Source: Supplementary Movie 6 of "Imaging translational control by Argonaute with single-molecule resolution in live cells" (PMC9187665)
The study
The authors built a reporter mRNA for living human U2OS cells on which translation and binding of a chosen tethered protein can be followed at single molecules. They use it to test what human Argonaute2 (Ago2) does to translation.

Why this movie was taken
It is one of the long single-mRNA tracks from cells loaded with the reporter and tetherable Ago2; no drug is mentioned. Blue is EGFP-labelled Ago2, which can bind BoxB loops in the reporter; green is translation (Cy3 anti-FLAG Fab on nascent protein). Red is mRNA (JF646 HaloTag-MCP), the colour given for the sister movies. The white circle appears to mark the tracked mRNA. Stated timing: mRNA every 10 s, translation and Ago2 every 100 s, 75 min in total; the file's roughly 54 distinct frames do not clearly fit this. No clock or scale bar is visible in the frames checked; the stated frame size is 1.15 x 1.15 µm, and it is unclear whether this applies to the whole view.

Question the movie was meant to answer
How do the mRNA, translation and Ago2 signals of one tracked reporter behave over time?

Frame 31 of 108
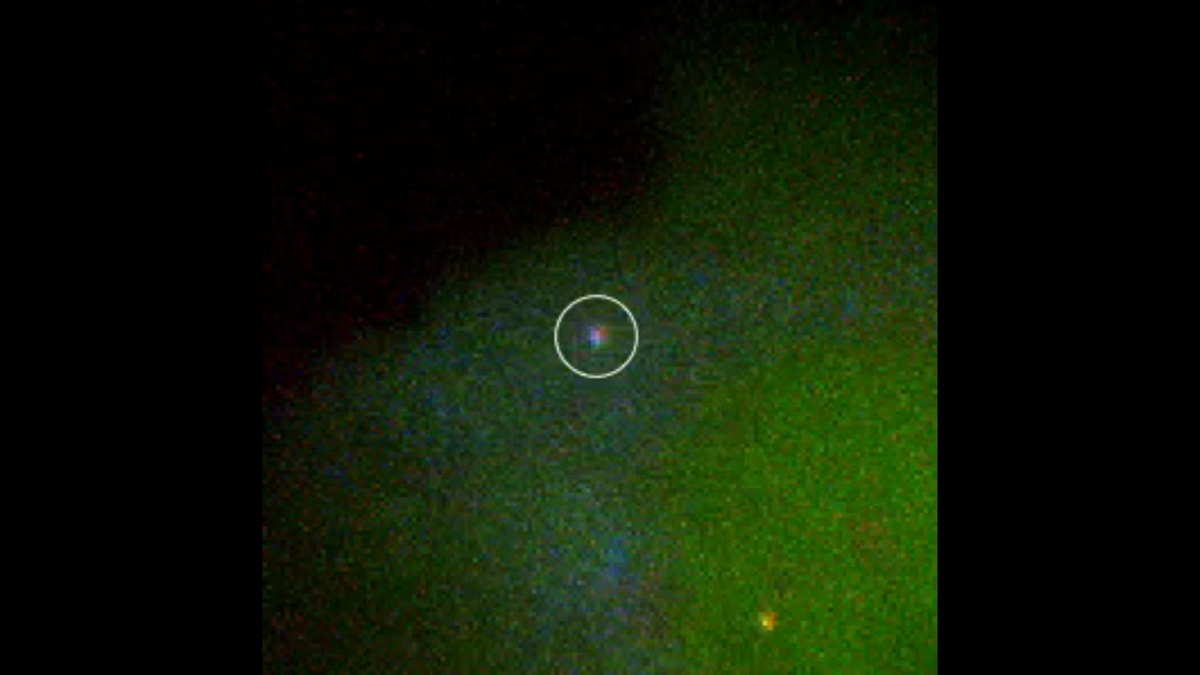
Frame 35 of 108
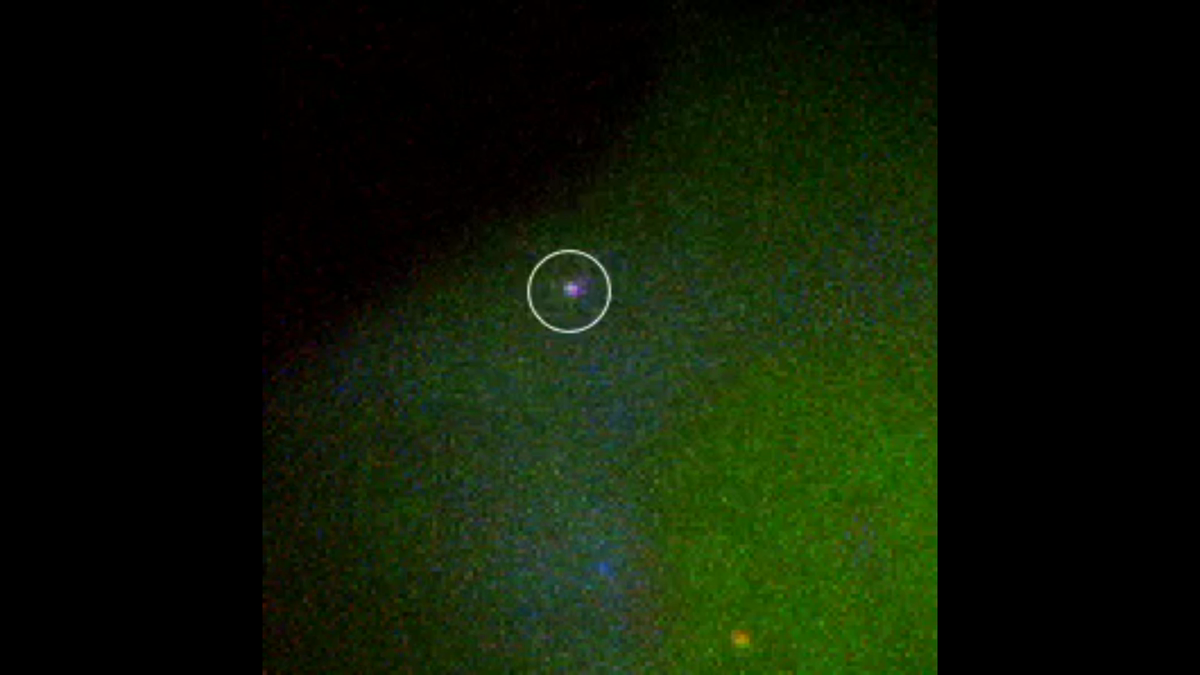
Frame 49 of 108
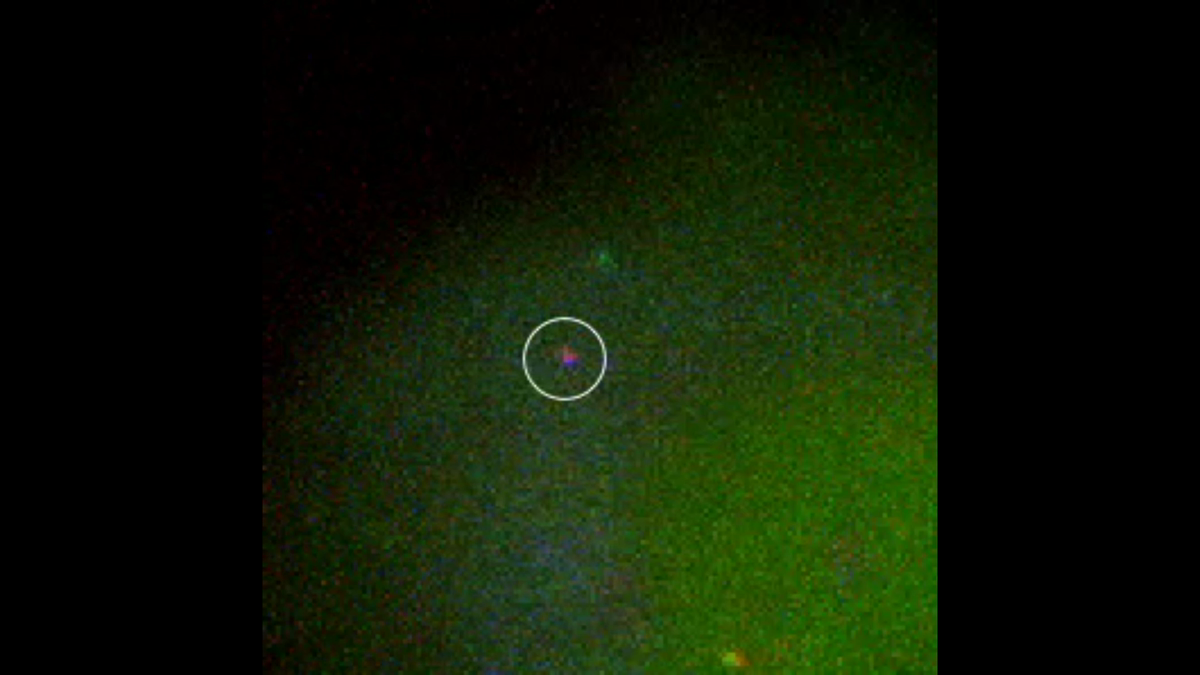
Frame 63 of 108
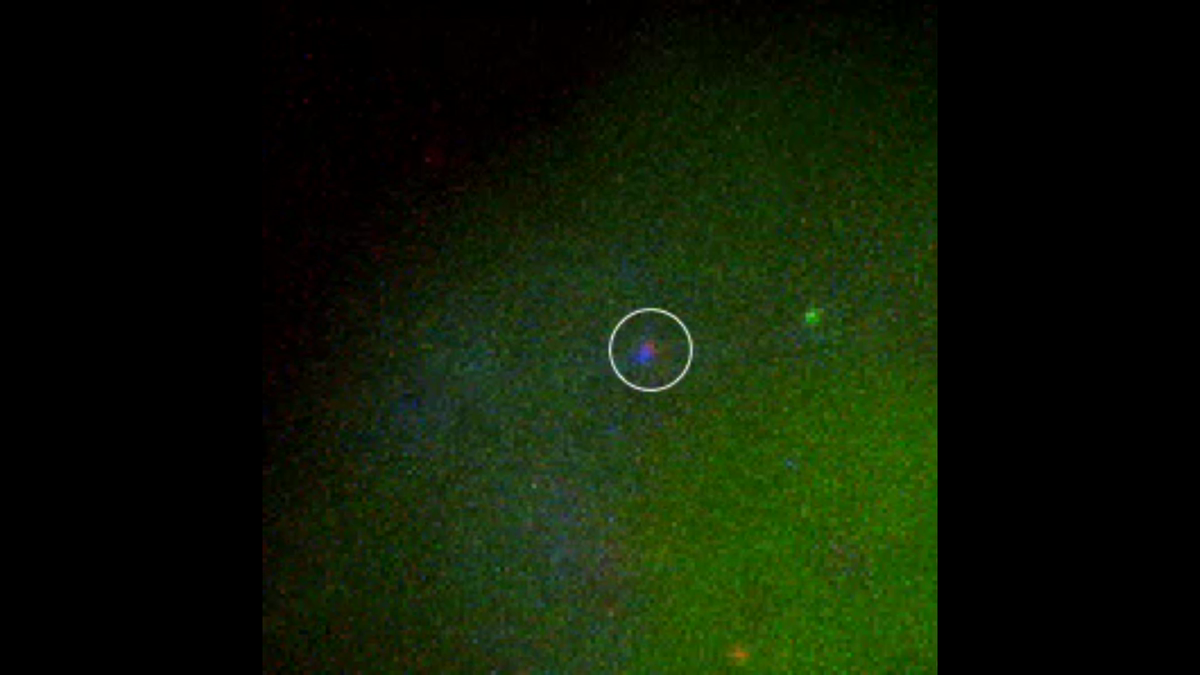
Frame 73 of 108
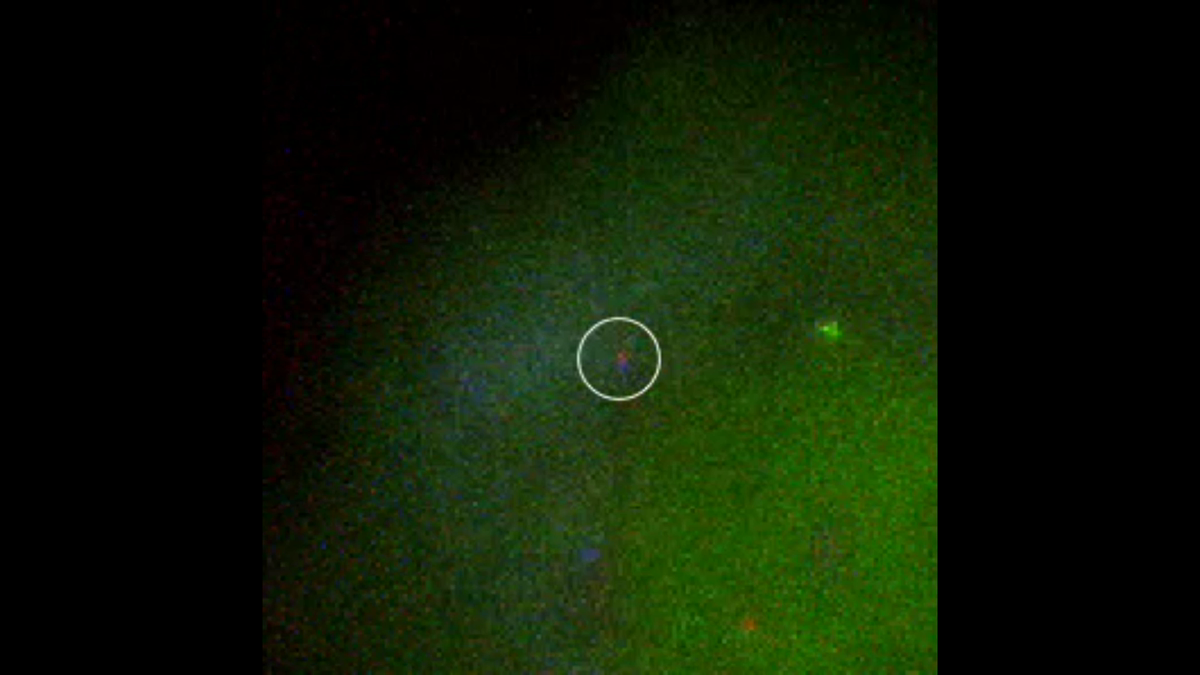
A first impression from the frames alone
Fab leaves the Ago2-bearing RNA in one step and a Fab focus without clear MCP appears nearby. Frames: up to about frame 46 the particle carries MCP, Ago2 and Fab. By frame 49 it has only MCP and Ago2, and a Fab focus with no clear MCP sits a few micrometres away where none stood before. Established: blocked initiation should make Fab decline as ribosomes run off, not hand over a whole focus. Inference: the absence of clear MCP on the new focus weakens the idea of two whole reporters separating. It favours a cut between the coding region and the MS2 array, with ribosomes staying on the 5' part. The authors call this a rare splitting event; the mechanism is open. Tethered Ago2 has no guide pairing at the BoxB loops, so if cleavage occurred it could be endonucleolytic decay, for example ribosome-coupled, rather than ordinary slicing.

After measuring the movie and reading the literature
Protein-making signal parts from its RNA mark
In one track, the signal of newly made protein leaves a tagged RNA that carries Argonaute2 within one image interval, and a spot of similar brightness with little or no RNA tag appears about 4 micrometres away; the authors already report and plot this rare split and suggest the RNA may have been cut, which is untested.

The reporter carries a coding region whose new protein binds Fab (green), BoxB loops that hold Ago2 (blue), and an MS2 array that binds MCP (red). If ribosomes simply stop starting, green should fade over many minutes. In this one track it does not. The file holds 54 images, each shown twice. The tracked RNA carries 115±26 units of green for 23 images, then 12 at file frame 47, and stays low for at least the next six. In the same image a green focus of 106 units is first seen about 4 µm away towards the cell margin. MCP and Ago2 remain on the old particle. The observation is right, starting at frame 47 rather than 49.

The cause is not tested. No tool here can supply separate end labels, faster imaging or a control split count. One measurement speaks against a simple hand-over: the jump needed, about 134 px in one interval, exceeds 30 of 30 later steps of the focus (largest about 90 px, from a check positions). The focus also later grows to about 200 units, more than the RNA lost. MCP-poor Fab foci appear in Movie 5 with no split. I therefore put a cut at about 40%, chance arrival at 25%, two partnered RNAs at 20% and a departing protein clump at 15%.

Is the focus free of MCP? It shows red at a quarter of its green, in 25 of 31 images above 2 null sd. Colour coding plausibly contributes: red and blue patches share one shape (r = 0.96) and colour is displaced from brightness. But simulated coding gives at most 0.12 of the measured 0.26, and the cleanest Movie 5 foci give 0.07-0.14. A remnant of up to about 30% of the tracked RNA's MCP is possible.

Nothing bears on which nuclease acted, so the ribosome-coupled proposal is untested. The late track is insecure: the circle jumps, and at 97-99 it holds a bright red-and-green particle.

The paper already reports this: the movie title, 2 of 26 tracks with suggested cleavage, Fig. 4D, and Supplementary Fig. 4A, which plots it and marks both spots. Left over is one detail: the focus holds its green for about 50 min, whereas harringtonine run-off has a half-time near 10 min. That could mean continued initiation, stalled ribosomes, or the persistent signal the Methods call artifactual. It is one particle. Overall: confirmed, and already in the source.

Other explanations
Chance arrival of an MCP-poor Fab focus while the RNA lost its nascent chains abruptly: about 25%. For: the needed jump exceeds 30 of 30 later steps of the focus, and MCP-poor Fab foci are seen in 8 of 54 images of Movie 5 without a split (frames 53-55, 81, 97, 101-107, perhaps three arrivals; frame 3 is an edge case). Against: needs the same image and similar brightness; no abortive release was otherwise expected without drug.
Two partners separating (a silent Ago2-bound RNA and a translating RNA with dim or no MCP that moved together): about 20%. For: the paper shows RNAs clustering; weak red on the focus is not fully explained by coding. Against: no significant MCP step on the tracked RNA.
A clump of Fab-bound protein leaving, rather than a translating fragment: about 15%. For: about 50 min without run-off; the Methods subtract 'artifactual translation signals that persisted for the entire experiment'. Against: ordinary release disperses the chains.
Ordinary run-off on the tracked RNA: not compatible with a one-image drop (paper: harringtonine half-time about 10 min).
Bleaching, focus loss or display scaling: unlikely, since red and blue stay on the RNA and mean green of the frame is steady (24.3 to 24.2 across frames 45-47).

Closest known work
PMC9187665 (opened), the source paper, is nearest: same event, same suggested cause, 2/26 tracks. It says siRNA-directed Ago2 cleavage was seen earlier as physical splitting of signals (its ref 26, not opened; not found in the open collection). What is left as new is only measurement on one track: the equal-brightness match, the MCP ceiling of about 30%, the focus lasting about 50 min, and the oversized first jump.
PMC12133301 (opened): review; describes live single-molecule NMD cleavage with XRN1 removing the 3' fragment at 38 nt/s, and summarises the source paper as seeing no mRNA decay after silencing. Differs: NMD reporter, no tethered Ago2.
PMC12190479 (not opened, abstract opening only): RNase L-cut mRNA fragments are translated; sequencing-based. PMC4911565, PMC6949252 (not opened): ribosome-coupled endonucleolytic cleavage, not live single-RNA imaging.

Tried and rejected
I first took the weak red on the departing focus as real MCP; it is unproven, because red and blue share one crescent and chroma is offset from luma, but the coding simulation explains at most 0.12 of the 0.26 ratio, so it is not disproved either. Nucleus-to-cytoplasm red/green slope (0.22-0.39) as a bleed-through bound: too loose, as MCP may itself be nuclear. Red-green offset was (1.8, -2.9) px on the tracked RNA and (-2.0, -3.0) on the focus: not decisive. The raw MCP drop (201 to 125) is not a significant step once fading is fitted. The harringtonine movie gave no usable colour control. Searches did not return the siRNA and NMD single-molecule papers.

